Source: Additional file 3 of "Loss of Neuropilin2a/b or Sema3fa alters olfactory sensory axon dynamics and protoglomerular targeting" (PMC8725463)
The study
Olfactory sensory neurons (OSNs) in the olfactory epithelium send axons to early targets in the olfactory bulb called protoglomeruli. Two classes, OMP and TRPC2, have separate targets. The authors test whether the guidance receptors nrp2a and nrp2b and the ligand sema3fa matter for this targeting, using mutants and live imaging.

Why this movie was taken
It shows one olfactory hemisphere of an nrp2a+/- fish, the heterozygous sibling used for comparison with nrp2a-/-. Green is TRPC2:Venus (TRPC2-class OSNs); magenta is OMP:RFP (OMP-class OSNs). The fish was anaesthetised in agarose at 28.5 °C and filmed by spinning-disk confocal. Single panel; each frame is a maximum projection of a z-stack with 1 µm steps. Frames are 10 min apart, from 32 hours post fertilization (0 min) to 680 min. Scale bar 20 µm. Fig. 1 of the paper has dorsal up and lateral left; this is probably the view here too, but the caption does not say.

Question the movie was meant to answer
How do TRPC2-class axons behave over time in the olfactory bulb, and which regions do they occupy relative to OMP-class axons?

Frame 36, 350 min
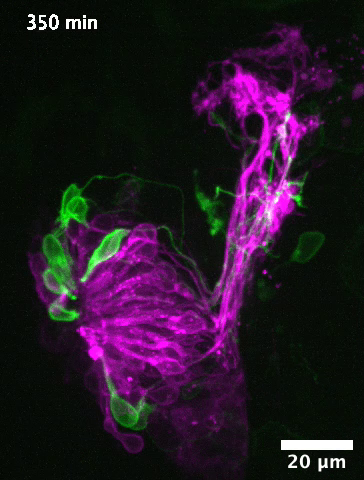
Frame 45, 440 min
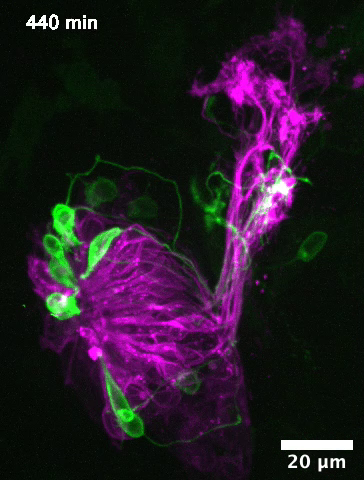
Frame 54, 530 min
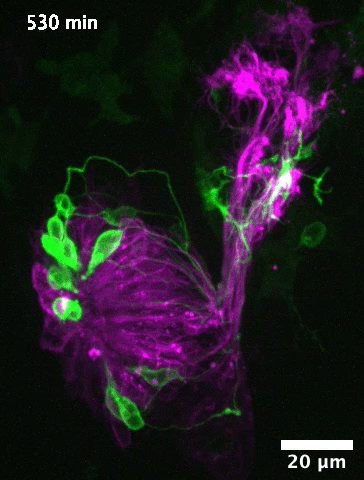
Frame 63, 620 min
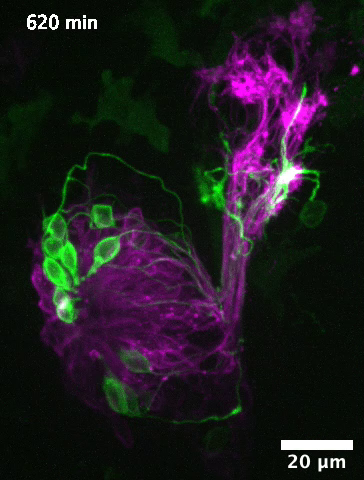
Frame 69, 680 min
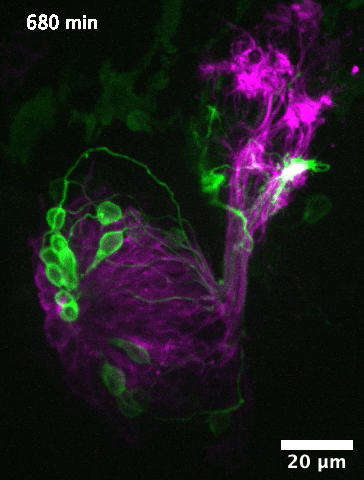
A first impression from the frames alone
One TRPC2:Venus soma abruptly appears OMP:RFP-positive too. Seen: at 360 min this soma is essentially Venus-only. By 380-400 min its interior carries strong OMP:RFP inside a Venus rim. The double signal stays with it for hours, although OMP:RFP is dimming elsewhere. The notes do not mention it. Known: OMP and TRPC2 reporters mark largely separate classes. Inference: this could be transient co-expression, engulfed OMP-neuron material, or an OMP soma lying above or below it. RFP inside a Venus membrane and the sudden onset make engulfment or overlap at least as likely as mixed identity.

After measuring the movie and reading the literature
Apparent two-colour neuron is probably overlapping cells
In one fish, a green nose neuron that seems suddenly to fill with the red marker of another neuron class is most likely one or two green cells sliding across a red bar that was already there at the edge of a neighbouring red cell.

What could not be tested comes first: the file is a maximum projection, so depth order, the decisive test, is missing. The case is one site in one fish.

The first reader saw a green TRPC2:Venus neuron at the edge of the nose rosette turn white, as if it had abruptly gained the OMP:RFP marker of the other class. The white patch is real from frame 38-39 to the end and is visible in the paper's Fig. 6A. The sudden gain is not.

In the red channel the RFP is a narrow straight bar, about 5 um long, at the inner edge of a superficial red cell. It was tracked in 7 of 7 frames before the change, at 300-360 min. At 360 min it lies between two green cells, RFP 206 with Venus 65. Ten minutes later it has moved about 0.6 px, but strong Venus covers 84% of it instead of 25%. The green cells moved. In 7 of 7 frames 41-47 part of the bar still lies beyond strong Venus.

A membrane-tagged reporter should redden the whole outline. The apical half of the green body stays at 49 before and 52 after, like other Venus cells (52 and 46), and in 20 of 20 frames red does not follow the green outline. That test is only moderately sensitive: an artificial 20% signal was found in 12 of 20 frames. At least two green cells, not one, are involved.

Some measurements go against me. The left half of the green body does become redder, 72 to 102. The bare red cell next to it rises from 77 to 92 along the same course (r 0.84), so I read this as that cell lying over or under, but that is inference. The bar also brightens and widens during the change, part of it was already under Venus earlier, and in 11 of 11 frames 57-67 it lies wholly inside the green outline. The two stay together for about five hours, though their small steps are not significantly correlated.

Overlap in projection remains the best reading, about 88%. Engulfment (about 6%) is not excluded: the source text reports occasional neuron death in Additional files 4 and 5. Yet a straight bar of constant angle on a persisting cell does not look like swallowed debris.

White superpositions of green and red cells occur in sampled frames of 3 of 3 other time-lapses, without a clear dated gain. The source passages read do not comment on this soma. A brightening marginal red cell remains as a small unexplained residue, its cell type unknown.

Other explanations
1. True co-expression / mixed identity, about 4%. For: left-half RFP rise, white pixels for hours. Against: both reporters are membrane-tagged (omp:lyn-RFP, trpc2:gap-Venus), yet the apical outline gains nothing (49 to 52) and red does not follow Venus in 20 of 20 frames; the test would catch a 20% signal in only 12 of 20 frames, so weak expression remains possible.
2. Engulfment of OMP material, about 6%. For: bar fully inside the Venus outline in 11 of 11 frames 57-67, keeps close to the Venus soma; OSN apoptosis does occur in this preparation (source text, Additional files 4 and 5). Against: straight, near-constant angle, appears continuous with the edge of a persisting RFP cell, not carried in step with the soma, does not round up.
3. Venus bleed-through, display or codec artefact, about 2%. Against: Venus of 250-254 beside the bar has red of only about 35-80 in most pixels; codec fringes are dark.
4. OMP soma at another depth: the accepted reading in substance, with a bar-like process rather than a round soma.

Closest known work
Nearest opened: PMC8725463 (source, passages): same movie; shows the patch in Fig. 6A without comment; makes no co-expression claim. PMC5637265 (opened, passages): same membrane-tagged omp and trpc2 lines, classes targeting non-overlapping protoglomeruli; somata not followed in time. PMC7952648 (opened, passages): olfactory rod cells, apical rods 5-10 um, occasional at 36 hpf, consistent beyond 46 hpf; similar length to the bar, but no omp reporter found there and identity not shown here. PMC3601810 (abstract only): neural crest source of microvillous neurons. Searches on co-expression, engulfment and identity switch gave no match in titles or abstracts. What is left as new: nothing for the double identity.

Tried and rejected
Sudden onset of RFP: rejected, bar present in 7 of 7 tracked earlier frames. Whole-soma gain: rejected for the apical half (49 to 52), but the left half does rise (72 to 102) and is only explained by inference. Rim co-expression test: negative in 20 of 20 frames, with limited sensitivity (synthetic 20% signal found in 12 of 20). Bleed-through: rejected by profiles. Rod cell or multiciliated lip cell as bar owner: not decidable. Z-plane, spectral and transcript tests: impossible with this file.

